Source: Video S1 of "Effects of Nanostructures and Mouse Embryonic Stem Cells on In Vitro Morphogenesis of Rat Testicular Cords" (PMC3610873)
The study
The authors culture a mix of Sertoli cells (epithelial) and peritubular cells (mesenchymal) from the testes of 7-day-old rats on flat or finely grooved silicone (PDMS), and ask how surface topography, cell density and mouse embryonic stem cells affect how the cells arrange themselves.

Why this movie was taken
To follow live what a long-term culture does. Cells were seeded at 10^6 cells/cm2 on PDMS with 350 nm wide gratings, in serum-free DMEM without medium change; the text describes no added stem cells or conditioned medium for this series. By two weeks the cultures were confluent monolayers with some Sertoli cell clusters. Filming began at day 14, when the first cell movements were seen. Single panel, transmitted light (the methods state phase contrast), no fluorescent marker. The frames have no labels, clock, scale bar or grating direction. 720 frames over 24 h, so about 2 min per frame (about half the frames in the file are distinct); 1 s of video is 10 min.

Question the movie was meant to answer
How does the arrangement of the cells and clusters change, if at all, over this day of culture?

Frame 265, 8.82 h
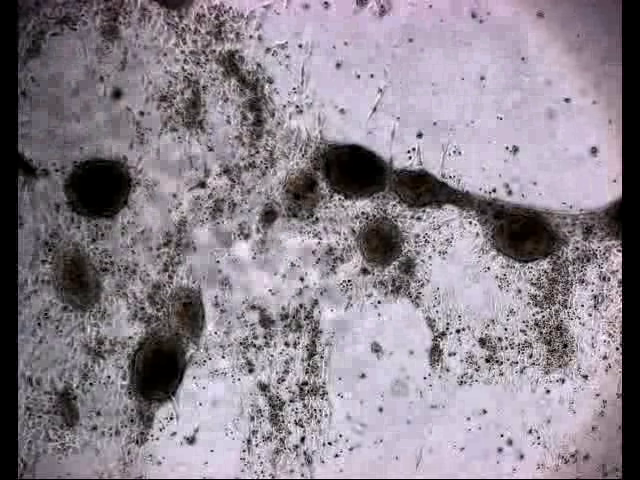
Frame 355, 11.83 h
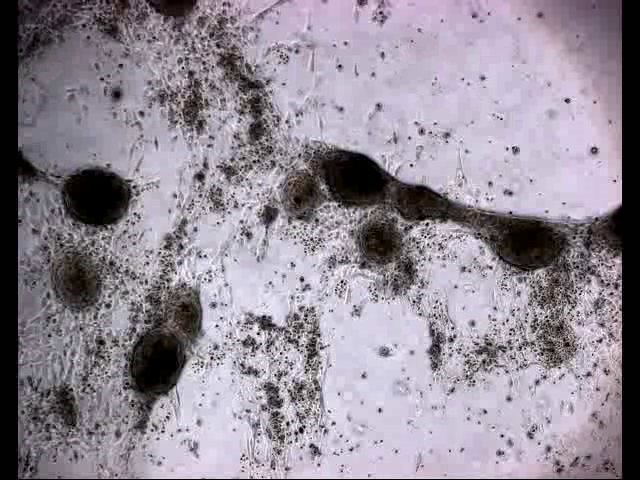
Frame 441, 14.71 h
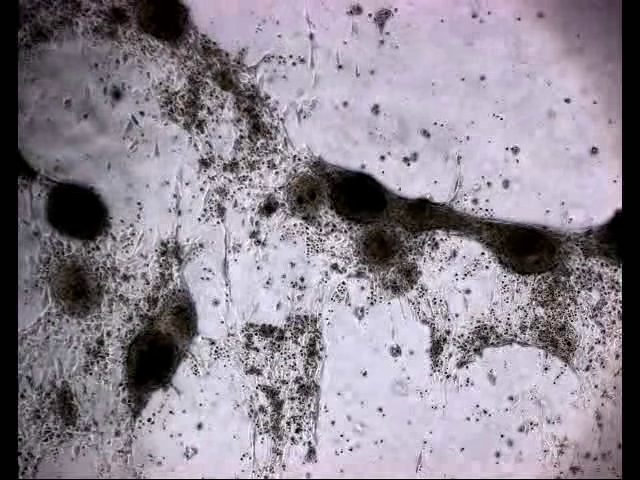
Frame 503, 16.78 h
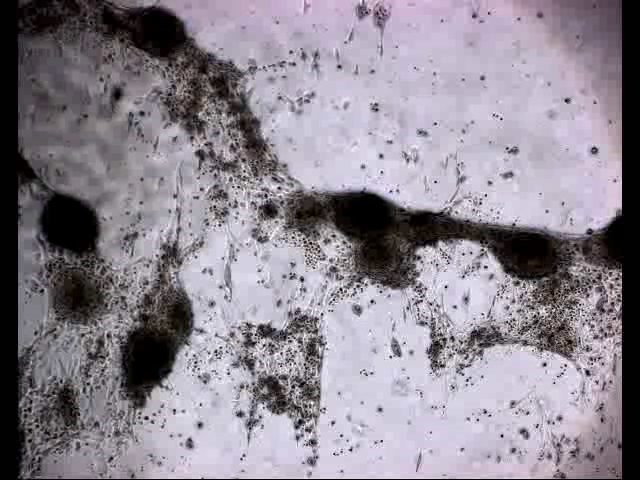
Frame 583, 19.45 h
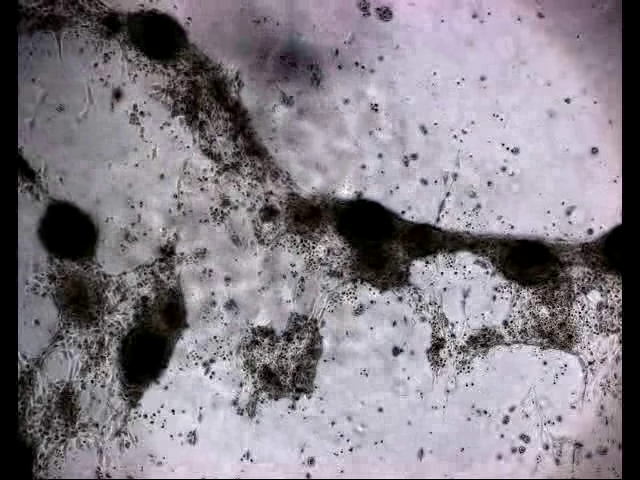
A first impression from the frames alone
A second, late wave of contraction: ragged edges stay ragged for about 10 h, then become smooth concave arcs at several sites within a few hours. Seen: the margin below the large right-hand ovoid stays ragged from about 2.8 to 13.7 h, then becomes a smooth arc by about 14.4 h. The upper gap's left margin straightens after about 14.2 h, the corner above the cord withdraws at about 15.7-16.1 h, and an arc spans the lower-left clusters by about 18 h. The cord also drifts faster from about 12 h. Known: smooth concave arcs between fixed points are expected when edge tension works against tissue tension. Inference: recoil from the first tears cannot explain a renewal 10 h later, so either contractility rose or adhesion fell across the culture. Possible causes are assembly of edge actomyosin cables, myofibroblast-like maturation of peritubular cells at free edges, or falling health in unfed medium.

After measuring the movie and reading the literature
Testis cell sheet contracts again, often in snaps
In one filmed field, a sheet of rat testis cells tore open, partly spread back, and then pulled in again later the same day, with sudden jumps at three of the four edges first pointed out and gradual change at the fourth.

What cannot be shown comes first. There is one field, no replicate and no marker, and no automatic edge-roughness measure worked. Whether onsets cluster beyond chance, and whether pull rose or grip fell, are untested.

The sheet does contract again late in the day. With stage drift below half a pixel, tissue motion is high for 2.5 h, almost stops at 5-7 h, and rises again after 12 h. All four named margins change: the right margin at 14.3 h, the upper strip at 14.5-15.8 h, the corner above the cord at 15.8-16.0 h, and the lower left gradually from about 14 h.

Three details alter the story. First, the right margin was not ragged throughout the lull. It had a smooth concave bite at 2.3-2.8 h, then cells spread back, filling that bite and the bay on the right. A smooth concave margin is therefore not a late acquisition. Second, renewal has no single onset. Strip and cord jump at 8.0-8.3 h, and the right margin steps at about 10.4, 12.2 and 14.3 h. The cord speeds up after 12 h only near its left end; at x=500 it does not. Third, change is abrupt at three of four named margins, with a pinned thread seen letting go at two of four. An unnamed central patch also moves in steps at 15.9, 17.4 and 20.9 h.

The best account for this field is a pulling sheet held by discrete anchors, where losing an anchor lets the edge jump towards a smoother line (about 60%). This partly meets the first reader's own refuting condition. Several things count against it: the lower-left arc is gradual, the right arc was partly concave before its snap, the central patch turned ragged again after its snap, and several sites changed within 14.3-17.4 h, which a slow field-wide change could explain. Haze spoils automatic counts mostly after 16.5 h. Actin cables, myofibroblast maturation and poor health remain possible but unsupported. The reader is right that direct recoil from the first tears is unlikely ten hours later (inference).

The source paper says edge contractions continue and slowly join clusters, without describing the lull, re-spreading or snaps. The nearest paper opened reports mouse testis networks that tear and regrow over hours, and arcs between anchors are established in single cells. What is left as new is the timing and stepwise character in one rat field: a new case of known behaviour, of low interest.

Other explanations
1. Culture-wide rise in contractility (peritubular maturation or edge cable assembly). For: multi-site renewal after 12 h, gradual creep before snaps, gradual lower-left arc. Against: steps at 8.1-8.3 h and 10.35 h precede it; concave margin already at 2.3 h; cord at x=500 does not speed up at 12 h. No marker, so untested. ~17%.
2. Culture-wide fall in adhesion from ageing, unfed medium. For: several sites let go; haze (possibly out-of-focus floating material) at 7-10 h and after ~17.5 h; paper says cords later detach and float. Against: margins spread back out mid-day. No viability readout, untested. ~13%.
3. Mechanical transmission: a tear in or outside the field reloads neighbours. For: corner and cord jump together at 15.8-16.0 h with the central patch moving at 15.9-16.0 h; cord and strip jump within ~15 min at 8.1-8.3 h. Against: the central patch is not visibly tied to the cord. ~8% as a separate cause.
4. Artefact. Drift excluded; compression refreshes recur every 100 frame numbers (49, 149, 249) and miss frames 429, 437 and 477. Frame 249 coincides with the 8.3 h strip step; the tissue stays displaced, so the move is real but its exact minute is uncertain. ~2%.

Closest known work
Nearest: PMC3949678 (opened by passages): mouse seminiferous tubule co-culture forms 'a dynamic network that could tear and regrow over the course of hours' (its Video S2), with alpha-SMA-positive cells at the frontier of the tightening network; cords form by compaction. Same: tear, regrowth, contraction, cords. Left as new: only the timing here (quiet interval, then renewed stepwise retraction) and edges smoothing as threads let go, in one rat field.
PMC8391736 (opened by passages): concave circular arcs between discrete adhesions in single cells, set by line over surface tension. Differs: single U2OS cells on micropatterns.
PMC3610873 (opened): source, continuing edge contractions.
PMC10482382 and PMC12527913 (search openings only; not opened): actin-cable behaviour at concave edges, but advancing rather than retracting. Searches on dewetting, monolayer retraction and episodic release gave nothing closer.

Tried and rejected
Automatic edge tracing for roughness and curvature (two versions): overlays miss the margin; discarded. First rerun crashed; first step detector returned nothing. Correlation-drop events: too sensitive to haze, replaced by displacement-confirmed steps, which find the visible snaps but pick up haze, mostly after ~16.5 h. Clustering of onsets in time was not tested: one field, few clean late events, coupled neighbours; the interval CV printed in a check (1.84) is not used because of haze hits. Texture area of the upper regions after 18 h is haze-contaminated and not used. No call was left for another test before this resubmission.

